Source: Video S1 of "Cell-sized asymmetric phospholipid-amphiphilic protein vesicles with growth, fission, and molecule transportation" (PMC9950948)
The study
The authors build synthetic, cell-sized vesicles (no living cells) by the droplet transfer method, designed to have phospholipid (DOPC) in the outer leaflet and the amphiphilic plant protein oleosin in the inner leaflet, and test the properties of these membranes.

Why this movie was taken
It is part of the experiments in which lysophosphatidylcholine (16:0 lyso-PC) micelles are fed to the solution outside the vesicles. The vesicles were prepared with 3.92 µg oleosin; the final lyso-PC concentration is 250 µM. Red is resorufin, a soluble dye loaded into the inner solution of the vesicle (100 µM in the starting solution). Green is TopFluor lyso-PC, a fluorescent tracer making up 0.14 mol % of the added micelles; it shows where lyso-PC is. Single-panel confocal time-lapse, both colours overlaid, 60x oil lens. Scale bar 10 µm. No clock is printed and the frame interval is not stated; it is also not stated how the first frame relates to the moment of addition.

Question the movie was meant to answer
What, if anything, happens to the vesicle, its membrane and its contents over time after lyso-PC micelles are added outside?

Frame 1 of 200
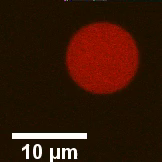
The vesicle is a closed, tense-looking sphere that still holds its contents: resorufin fills the lumen evenly, and almost none shows in the surrounding solution. It is about 9.5 µm across, close to the size of a small animal cell. Its membrane is designed to be a hybrid, with DOPC facing outward and oleosin facing the lumen. In plants, oleosin coats oil bodies and anchors itself by a long hydrophobic hairpin; here that hydrophobic part probably packs against the DOPC chains. The membrane carries no dye of its own, so the frame cannot confirm this asymmetry; the sharp edge of the resorufin only shows that a barrier is present.

The experiment tests how this barrier handles added lipid. Lyso-PC has one chain and a relatively large headgroup, so in ordinary bilayers it leaves micelles, enters the outer leaflet quickly and crosses to the inner one slowly. The outer leaflet could then expand, so the membrane might grow, bend or bud; enough lyso-PC could instead open pores or dissolve it. Resorufin will report leakage, and TopFluor lyso-PC will report uptake. No distinct TopFluor rim is visible yet, so lyso-PC either has not arrived or is bound below detection.

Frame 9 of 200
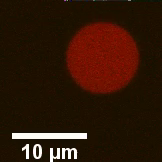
The vesicle is losing resorufin signal while its boundary stays intact. The lumen dims steadily from the first frame onward and evenly from centre to edge, yet the vesicle remains round and about 9.5 µm across, with no bud, dent or visible break.

The dimming could be bleaching by the repeated laser scans, or slow escape of resorufin, whose small, uncharged form can cross ordinary bilayers. Evenness cannot separate the two: a dye this small should mix across the lumen in well under a second, and escaped dye would be diluted into a huge outside volume, so the dark surroundings do not rule out leakage either. The gradual course, without a sudden drop, makes bursting unlikely and bleaching probably the simpler explanation.

No TopFluor rim has appeared and the membrane has not visibly expanded, so there is still no evidence of lyso-PC uptake, and the fading cannot yet be credited to it.

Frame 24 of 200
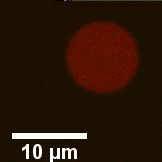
The vesicle keeps losing resorufin signal, gradually and with no sudden step, while its boundary holds. The lumen is clearly dimmer than at the last note but still well above the surroundings, so much of the dye remains inside and fluorescent. A large, lasting hole would probably have emptied it abruptly. Bleaching, slow permeation or a few tiny pores could each produce a gradual decline like this, so the fade still does not reveal the cause; a vesicle without lyso-PC, scanned identically, would help.

The membrane also shows no response in shape. It stays round and about 9.5 µm across, without buds, tubes or visible undulations, so it has not gained enough slack area to deform at this scale. TopFluor lyso-PC still forms no rim. However, the tracer is scarce, and inserting lyso-PC could enlarge the area by a few percent while widening the vesicle only 1–2%, so modest uptake could go unnoticed.

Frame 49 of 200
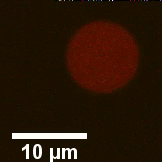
The vesicle still holds together, and its resorufin signal falls only slightly further, with no sudden step. The loss is smaller than in the earlier frames. Simple bleaching and simple permeation would both slow like this as less fluorescent dye remains, so the cause stays open. However, if lyso-PC were steadily making the membrane leakier, for example by opening more or larger pores, the loss should speed up, and it has not. The barrier is therefore probably not failing progressively at this stage.

The membrane remains round and about 9.5 µm across, without buds or undulations, and no distinct TopFluor rim stands out. Lyso-PC at 250 µM is well above its micelle-forming concentration, and in ordinary phospholipid vesicles such levels can permeabilise or dissolve the bilayer. If the micelles have already reached this vesicle, which the movie cannot show, its membrane is tolerating them so far; whether oleosin contributes cannot be judged here.

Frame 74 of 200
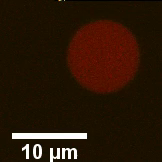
The vesicle has stopped losing resorufin signal and begins to regain it. The lumen sits on a low plateau, just under half its starting brightness, until about frame 60, then becomes roughly 9% brighter by frame 74. This adjusts the earlier reading. Permanent bleaching or escape into a large outside volume could slow down, but neither could reverse, and diluted dye would not flow back in. Part of the early fade was therefore probably reversible, such as laser-driven conversion of resorufin into a dark form that later returns. Its reduced form, dihydroresorufin, does not fluoresce and the reduction is reversible (PMC6115633), but the movie does not identify the dark form. Some early leakage is not excluded.

The barrier is thus not visibly failing. The vesicle stays round and about 9.5–9.7 µm across, without lasting deformation or buds. TopFluor at its edge is only just rising above background in the last frames, too weakly to stand out as a rim. Lyso-PC uptake remains undemonstrated, so this stability cannot yet be called resistance to it.

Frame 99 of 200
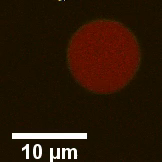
The vesicle membrane now appears to be collecting lyso-PC. TopFluor at the edge builds up gradually through this interval and now follows most of the outline as a faint rim. At 0.14 mol % of 250 µM, the tracer is only about 0.35 µM in solution, so a visible rim means it is concentrated at the membrane. Lyso-PC probably leaves micelles and inserts its single chain into the outer DOPC leaflet, but micelles sticking to the surface would look the same, and light microscopy cannot resolve the two leaflets. The late onset could reflect slow delivery to this vesicle or slow build-up to a detectable level.

The barrier tolerates this early binding. Resorufin signal rises by about another 10% as the rim appears, the opposite of what lyso-PC-induced leakage would give, and the vesicle remains nearly round, with no bud and no growth beyond measurement error. TopFluor light spilling into the resorufin signal is an unlikely source of the rise, because TopFluor in the lumen itself hardly changes. Because the dye faded before the rim and recovers during it, leakage through lyso-PC is a poor explanation of the fade, though undetected binding could have come earlier.

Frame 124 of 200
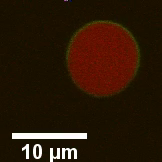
The vesicle membrane keeps collecting lyso-PC. The TopFluor rim brightens steadily through the interval without levelling off and is now distinct around nearly the whole edge, which supports the earlier reading of the faint rim as real binding. Uptake therefore has not reached a balance with the solution.

The rim is about twice as strong over one half of the vesicle. Lyso-PC may be arriving mostly from that side, but in an ordinary fluid bilayer lipids would spread around a vesicle this size within seconds to tens of seconds. A lasting difference could mean slower mixing here, micelles stuck to the surface or contact with something unlabelled, though a small offset between the two colour channels would look similar.

The barrier still holds: resorufin signal rises by roughly another 9%, so leakage does not visibly increase as lyso-PC builds up. The vesicle slowly lengthens along the line from the bright to the dim side, to about 9.9 by 9.4 µm measured at the edge of the dye. The elongation hints at a little spare membrane or a gentle pull; no bud forms, and overall growth is too small to claim.

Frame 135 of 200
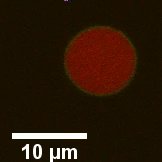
The vesicle keeps gathering lyso-PC at first, then changes abruptly. Until frame 133 its TopFluor rim strengthens, mainly along the already brighter half, and the vesicle is slightly elongated, about 9.9 by 9.2 µm at the edge of the dye. By frame 135 the bright half has fallen to the level of the dim half, which itself has not changed, and the vesicle looks nearly round, about 9.3 by 9.0 µm.

Because only one half loses signal, a simple shift of focus is not enough to explain the change. The bright side may have been in contact with something unlabelled, or carried extra micelles or a small membrane fold, and then come free; release of a gentle pull would also let the outline round up. Shedding of lyso-PC-rich membrane above or below the focal plane is possible, but no bud or daughter vesicle is visible. Tilting of an elongated vesicle could contribute.

Resorufin does not drop and continues its slow rise, so the vesicle did not burst or empty. The loss of the lopsided rim makes a fixed channel offset, raised earlier, an unlikely sole explanation.

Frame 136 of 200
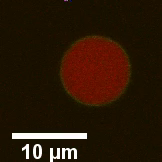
The vesicle is moving as a whole, with its membrane and contents intact. It travels about 1.5 µm in this single frame, after barely moving for most of the movie and shifting about 0.3 µm in the frame before, without a tail, bud or trailing fragment. It probably came loose from a weak attachment, or was carried by flow. Diffusion alone would typically need around ten seconds to move a vesicle this size so far, and the frame interval is unknown. Stage movement is also possible, as no other object serves as a reference.

The membrane keeps a faint, even TopFluor rim, so some lyso-PC stays bound. The outline is now round, about 9.1 µm at the edge of the dye. The bright half of the rim and most of the elongation had already gone one frame earlier, so this jump did not cause their loss; release of an attachment on that side would explain both, in that order, although nothing attached is visible. Shedding of a little membrane is not excluded. Resorufin is about as bright as before, so the barrier withstood the displacement without detectable leakage.

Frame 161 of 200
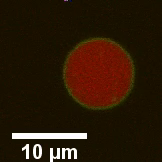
The vesicle membrane is collecting lyso-PC again and seems to start folding inward. Its TopFluor rim, faint after the displacement, roughly doubles above background and is now a distinct, continuous band. It is also nearly even all round, as expected if the tracer spreads through a fluid membrane, so the earlier lopsidedness probably came from local contact or uneven delivery.

Small TopFluor spots appear on the inner side of the rim from about frame 149 and are clear within the lumen by frames 158–161, changing place between frames. They lie well above the noise and are probably inward folds or tubes seen in section, or small vesicles in the lumen; connections to the surface are not visible. The vesicle stays round at a constant 9.1–9.2 µm measured at the edge of the dye, so any added area is being stored in such folds, or is too small to see, rather than widening the outline.

The barrier still holds: resorufin signal keeps rising slowly, to almost three-quarters of its starting value. The vesicle also moves more from frame to frame than it did before the displacement, so it is probably no longer firmly attached.

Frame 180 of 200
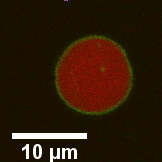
The vesicle gains membrane first in its lumen, and then its surface suddenly becomes floppy and wider. The TopFluor rim strengthens until about frame 175 and then begins to level off. While the outline is still round and unchanged in size, up to frame 176, TopFluor spots and a thin straight strand about 3 µm long are already visible inside it. They shift between frames and are probably inward tubes or folds, though connections to the surface are not visible. In other vesicles, internal nanotubes store membrane area and feed it back to the surface (PMC8564416).

At frame 177 the outline bulges unevenly and its section grows by about 10% in one frame, reaching about 20% by frame 180. A taut sphere cannot undulate like this, so the membrane now has spare area, probably because lyso-PC insertion has outpaced water entry. If it were still a sphere, the widening would mean roughly 30% more volume, diluting the dye; yet resorufin stays about as bright. Flattening of a slack vesicle, or a section nearer its equator, may therefore explain part of it.

Inward bending is unexpected if lyso-PC expands only the outer leaflet, which should favour outward shapes (PMC4503622), so transfer to the inner leaflet, oleosin or unequal solutions may contribute.

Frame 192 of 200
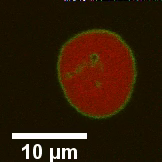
The vesicle is now storing extra membrane as tubes inside its lumen. Curved, TopFluor-bearing strands pass in and out of the focal plane, one about 6 µm long, then a beaded strand appears beside a ring about 1 µm wide. The earlier internal spots were therefore probably tubes cut across by the optical section. The ring's centre is poor in resorufin, as expected if the membrane folded inward and enclosed outside solution, although no neck to the surface is resolved.

The surface is also expanding: the outline stretches to about 10.6 by 12 µm, too elongated for a taut sphere. Lyso-PC is probably adding area faster than water enters. Inward tubes suggest that the lumen-facing leaflet favours more area, perhaps through lyso-PC transfer or oleosin's shape; differing solutions across the membrane could also bend it inward.

Resorufin stays about as bright, so this remodelling causes no evident leakage, and the wider section need not mean equal growth in volume. A small TopFluor spot outside the edge is brief and could be a micelle cluster.

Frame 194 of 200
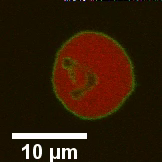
The vesicle's internal tubes now look wider and plainly hollow. The ring seen earlier was about 1 µm across; the bent segments are now about 1.2–1.6 µm wide, with TopFluor along their edges and cores poor in both resorufin and TopFluor. This supports inward-folded membrane enclosing outside solution rather than solid lipid clumps. Added area and fluid entering from outside could be widening the tubes, although wider segments may simply have moved into focus. Swollen parts alternate with narrower ones, as in tubes that become beaded in other lipid systems. The strands rearrange markedly every frame, so they are flexible and mobile.

The tube wall also keeps resorufin out of the cores, and lumen brightness is unchanged, so the barrier survives the folding. The outer outline is less elongated, about 11 by 11.8 µm, without clear overall growth.

A faint TopFluor spot stays at the same place on the outer surface for two frames, so an attached micelle cluster or a small outward fold is possible.

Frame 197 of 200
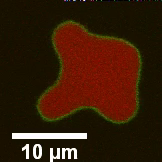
The vesicle gives up its inward tubes and spreads its spare membrane into its outer surface. The tubes first become two hollow beads joined by a narrow neck, then one ring about 2.4 µm wide inside a 12.5 by 11.8 µm outline. One frame later no internal membrane is visible and the vesicle is a four-lobed star. Its rim lengthens from roughly 38 to 49 µm around a section of similar area, so it has far more membrane than its volume needs.

Probably the beads merged and opened outward through a neck still joined to the surface, though drift out of focus is possible. In bilayer models, inward tubes, then one inward sphere, then starfish shapes follow as the outer leaflet gains relative area, which fits continuing lyso-PC insertion. The inward preference I noted earlier therefore seems to have been temporary.

Resorufin stays about as bright throughout, so the barrier survives even this abrupt remodelling.

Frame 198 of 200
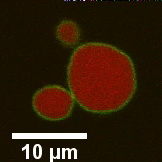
The vesicle sorts its spare membrane into nearly spherical compartments, so the star becomes a chain of buds in one frame. Two of the four lobes, on the same side, round up into beads about 5 and 3.3 µm wide, while the other two merge into a body about 9.3 µm across. This continues the outward trend: as the outer leaflet gains relative area, bilayer models predict elongated shapes and daughter vesicles.

No resorufin-filled bridge is visible. The larger bead meets the body at a bright TopFluor point, which could be a closed neck or two touching membranes; the smaller one is separated by a slight gap, but a neck may lie out of focus. Division is therefore possible, not proven.

The body is still angular and the larger bead oval, so volumes and areas worked out as if they were spheres would be too large; what is clear is that the membrane now encloses three compartments, which takes more area than one sphere of the same volume. All retain resorufin; the small bead's dimmer, blurred section probably lies off its equator. Division, if it occurred, caused no evident leakage.

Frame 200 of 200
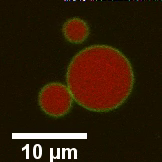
The vesicle has settled into three taut, round compartments, which now look like one parent with two daughters. By frame 199 the angular body and oval bead have rounded up, and little changes afterwards; the compartments measure about 9, 4.6 and 3.5 µm to the outside of the rim. Membrane tension or bending elasticity probably drives this rounding once slack is used up.

The smallest compartment is probably separate: its gap from the body, between the edges of the dye, widens from about 0.7 to 1.1 µm, with no visible tether, although a thin one could lie out of focus. The middle compartment settles closer to the body. The TopFluor contact there is nearly twice as bright as a single rim, as expected where two membranes overlap, but the dye dips only slightly across it, so adhesion, a closed neck or even a narrow open one remains possible.

As spheres, they hold about the volume of the round vesicle just before it deformed, with roughly 25% more area. Against the wider section of the first frames the gain is only about 13%, with less volume, so growth is likely but its size is uncertain. Resorufin remains in all three without evident new loss, so the barrier survived. Oleosin's role cannot be isolated from this vesicle alone.

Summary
The vesicle uses its membrane as both a barrier and a store of area. Lyso-PC probably leaves micelles and inserts into the outer leaflet; when area grows faster than volume, the sphere slackens and folds. No clock is given, so times are frames.

In frames 1–50 the vesicle stays round, about 9.5 µm wide, while resorufin dims to just under half. From about frame 60 the signal climbs again, to roughly 80% of its start by the end. A faint TopFluor rim is visible by about frame 99 and strengthens to frame 133, mostly on one half, as the vesicle slightly elongates. By frame 135 the bright half drops to the level of the other and the vesicle rounds up; one frame later it jumps about 1.5 µm. Release from an attachment would fit, but none is seen. The rim then rebuilds evenly.

TopFluor spots enter the lumen from about frames 149–158, and a thin strand by 170, while the outline is still round. The outline slackens abruptly at frame 177, and inward tubes with resorufin-poor cores are plain by frames 192–194. At frame 197 these vanish and the vesicle becomes a star; at frame 198 it forms three beads. By frame 200 these are taut spheres of about 9, 4.6 and 3.5 µm, all holding resorufin.

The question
Lyso-PC accumulates at the membrane, the surface probably grows, and the vesicle remodels into three dye-filled compartments without bursting. The movie answers this partly. Uptake is clear (frames 99–133 and 137–175), as are remodelling (from about 158) and retention of resorufin through it. Growth rests on treating the compartments as spheres: about 25% more area at equal volume compared with frames 136–176, but about 13% compared with frame 1. Complete division is likely for the small daughter, which shows a widening gap with no visible tether, but unproven for the one still touching the parent.

Slow leakage cannot be excluded, but the recovery of the signal means that the early fade was at least partly reversible and cannot be read as dye loss. The movie has one vesicle and no control without lyso-PC or oleosin. In companion movies, a vesicle with the same oleosin and less lyso-PC also forms internal strands and breaks into several dye-filled pieces, while one DOPC-only liposome binds lyso-PC and stays round to its last frame. Single vesicles cannot establish oleosin's contribution.

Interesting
1. The membrane folds inward before dividing outward (frames 158–198). Adding lipid to the outer leaflet alone should favour outward shapes (PMC4503622), so the preferred curvature may reverse as the leaflet areas change. The sequence is clear; the cause is a guess. Fast three-dimensional imaging across several sugar gradients and oleosin doses, with DOPC-only vesicles, would test it.

2. An area gain of 13–25% could need the inner side to expand too, yet palmitoyl lyso-PC does not cross ordinary liposome membranes over many hours (PMC10598287). Oleosin spreading out, or lyso-PC crossing this unusual membrane, could account for it. My confidence is low to moderate, as the areas come from single sections. Labelled oleosin, and quenching of outer-leaflet NBD-lyso-PC with dithionite, could distinguish these.

3. Resorufin fades before any visible rim, then recovers while lyso-PC builds up. Leaked dye would not return, and TopFluor in the lumen is too weak to explain the rise. A companion vesicle shows the same course and a sudden one-frame brightening that fades again, as if scanning had paused. Reversible photochemistry is therefore likely; the dark form is unknown. Varying laser dose and pauses, and co-loading a larger, photostable dye, would test it.

